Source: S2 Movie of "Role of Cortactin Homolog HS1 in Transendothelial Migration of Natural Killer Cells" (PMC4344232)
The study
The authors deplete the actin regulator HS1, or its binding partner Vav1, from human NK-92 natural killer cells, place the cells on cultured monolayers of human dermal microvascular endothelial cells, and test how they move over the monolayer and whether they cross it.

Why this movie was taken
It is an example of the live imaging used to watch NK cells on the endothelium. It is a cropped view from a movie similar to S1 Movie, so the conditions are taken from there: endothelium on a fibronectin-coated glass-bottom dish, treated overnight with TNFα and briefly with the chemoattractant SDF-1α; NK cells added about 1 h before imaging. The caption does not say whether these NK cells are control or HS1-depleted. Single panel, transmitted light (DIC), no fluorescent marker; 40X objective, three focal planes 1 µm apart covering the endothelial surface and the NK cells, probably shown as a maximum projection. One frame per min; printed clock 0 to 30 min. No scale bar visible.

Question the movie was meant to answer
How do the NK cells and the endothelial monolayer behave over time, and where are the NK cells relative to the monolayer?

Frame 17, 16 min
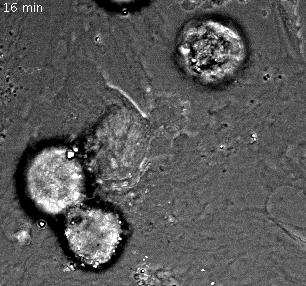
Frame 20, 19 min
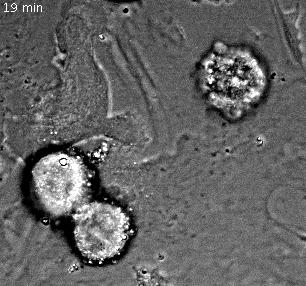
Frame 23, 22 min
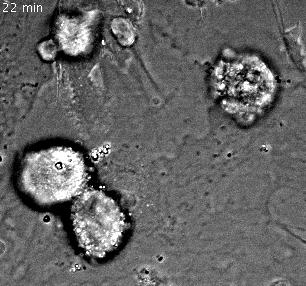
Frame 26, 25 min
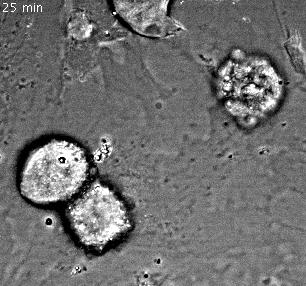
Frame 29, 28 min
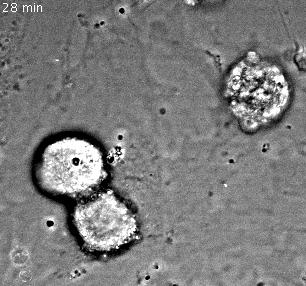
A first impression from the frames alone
The flattened NK cell re-thickens from a point: possible return through the endothelium. Frames: a small bright spot appears inside the thin territory at 20 min, becomes a refractile mass at 21 min and a haloed body by 22-23 min, while the sheet shrinks to fine lines. Inference: growth from one point as the sheet empties fits flow up through a narrow opening, so crossing could be reversible within minutes. Known: reverse transendothelial migration is described for other leukocytes. Alternatives are contraction of a cell that was always on top, or arrival of the haloed cell that left at the same edge by 20 min.

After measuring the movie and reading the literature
Flattened immune cell pops up at several points
A natural killer cell that had apparently slipped under a blood-vessel cell layer seems to push back up at three separate spots within about two minutes, and in a second movie a similar flat cell thickens the same way and then crawls off.

Depth decides this question, and these movies cannot show it: they are unlabelled, projected DIC images. What follows rests on two events, one in each of two movies, with a complete return visible in one.

In S2 an NK cell goes flat between 13 and 14 min, becoming a thin, halo-free territory. The authors use this sequence as their example of passage through the endothelium. The reader noticed a thick body growing out of it, and that is real. A 54 px2 spot at 20 min becomes 376, 1002 and 1140 px2 over three minutes, almost in place, and gains a ring nearly as dark as that of the neighbouring NK cells. The sheet meanwhile retracts.

Two details change the reading. Growth is not from one point: two further bodies appear at 21 min. And the main body collapses by 25-26 min, while a large spread body sits at the top edge. That may be the same cell or the earlier edge cell, so S2 does not show a completed return.

S1 supplies the ending. It starts with a similar flat territory. Bodies appear in frames 3-4 and are almost gone in frame 5, with the sheet still there. Others appear at new places in frames 6-7; one enlarges, the sheet disappears, and an NK cell crawls off by frames 10-15. A neighbour arrives during this, but after the first bodies. Another flat outline in S1 stays flat from frame 36 to 61; its identity is unknown.

The best reading is a cell beneath the endothelium pushing up through several openings. Separate bodies and loss of the sheet are seen. Position below, the openings and a single owner are inferred, helped by the authors' own reading and by T cells being flat under endothelium. Against it, one S2 body lies at or beyond the sheet outline, texture does not fall smoothly, and my event detectors were too unspecific to give a rate. Blebbing on top, or two hidden cells, remain possible.

The paper knows returns happen: Methods exclude cells that "transmigrated back up". Its Discussion and Figs 2, 3 and 5 do not take this up, and Fig 2B jumps from 20 to 29 min. Reverse crossing is established in neutrophils. What I did not find described is a lymphocyte surfacing at several points. Z-stacks of sparsely labelled cells with a junction marker would decide.

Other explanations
1. Cell always on top, contracting or blebbing (about 20%). For: a DIC projection gives no depth order. Against: separate bodies come and go while the sheet persists (S1 frames 3-6), unlike one cell rounding up; large apical blebs are not excluded.
2. Two or more flat cells under the layer, each giving one body (about 8%). Against: only one cell was seen to enter in S2. For: the right body is at or beyond the outline, and S1 begins with the territory already flat, so the number of cells in it is unknown.
3. Another cell arriving from the edge or settling from above (about 6% for the early bodies; open for the S2 edge body). Against: the 20 min spot is isolated inside the frame and its centroid moves only 1-3 px per min. In S1 a neighbour does arrive at frames 4-8, close enough that later identity is by eye, but the first bodies (frames 3-4) precede contact and two cells are distinct from frame 8 on.
4. Focus or display artefact (about 1%). Against: the pair's ring is unchanged, and drift is small and there is no brightness step.

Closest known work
Nearest opened: PMC4344232 (source, opened): states that NK cells transmigrated back up, as an exclusion rule. Left as new: a visible time course, and emergence at several spots.
PMC4504024 (opened at passages): neutrophil reverse transendothelial migration in vivo; cites earlier in vitro neutrophil and monocyte/JAM-C work. Same: abluminal-to-luminal passage. Differs: neutrophils, venules, through junctions; multi-site emergence not found in the passages read.
PMC5810271 (opened at passages): T cells under endothelium, DIC plus interference reflection; flattened subendothelial crawling, and 11 of 40 crossing T cells withdrew pseudopods to the apical side. Same: flat phase, reversibility. Differs: withdrawal during the first crossing, not re-emergence of a fully flat cell.
PMC8167051 (opened at passages): neutrophils under endothelium steer round focal adhesions; no return in the passages read.
PMC8284598, PMC12523990, PMC6901223 (search abstracts only): reverse crossing of neutrophils, monocytes, dendritic cells.
PMC4657048 (search abstract only): review naming invadosome-like protrusions; their likeness to probing from above is my inference.

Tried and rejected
Three automatic flat-to-thick detectors found the S2 bodies but were not specific: 12 hits in S2 and 780 in S1, 20 and 2100, 34 in S2 and 45 in an S1 patch. No rate is drawn from them. A fixed texture box in the S1 sheet was contaminated by the arriving neighbour. Matching S2 to S1 found no overlap at the scales tried (best correlation 0.44). Tracking the pair to ask whether the sheet passed beneath was inconclusive because the two cells merged in the segmentation at 18 min. Single-point growth was rejected in favour of three spots. Two targeted searches gave no paper on one leukocyte emerging at several points: weak evidence of absence.

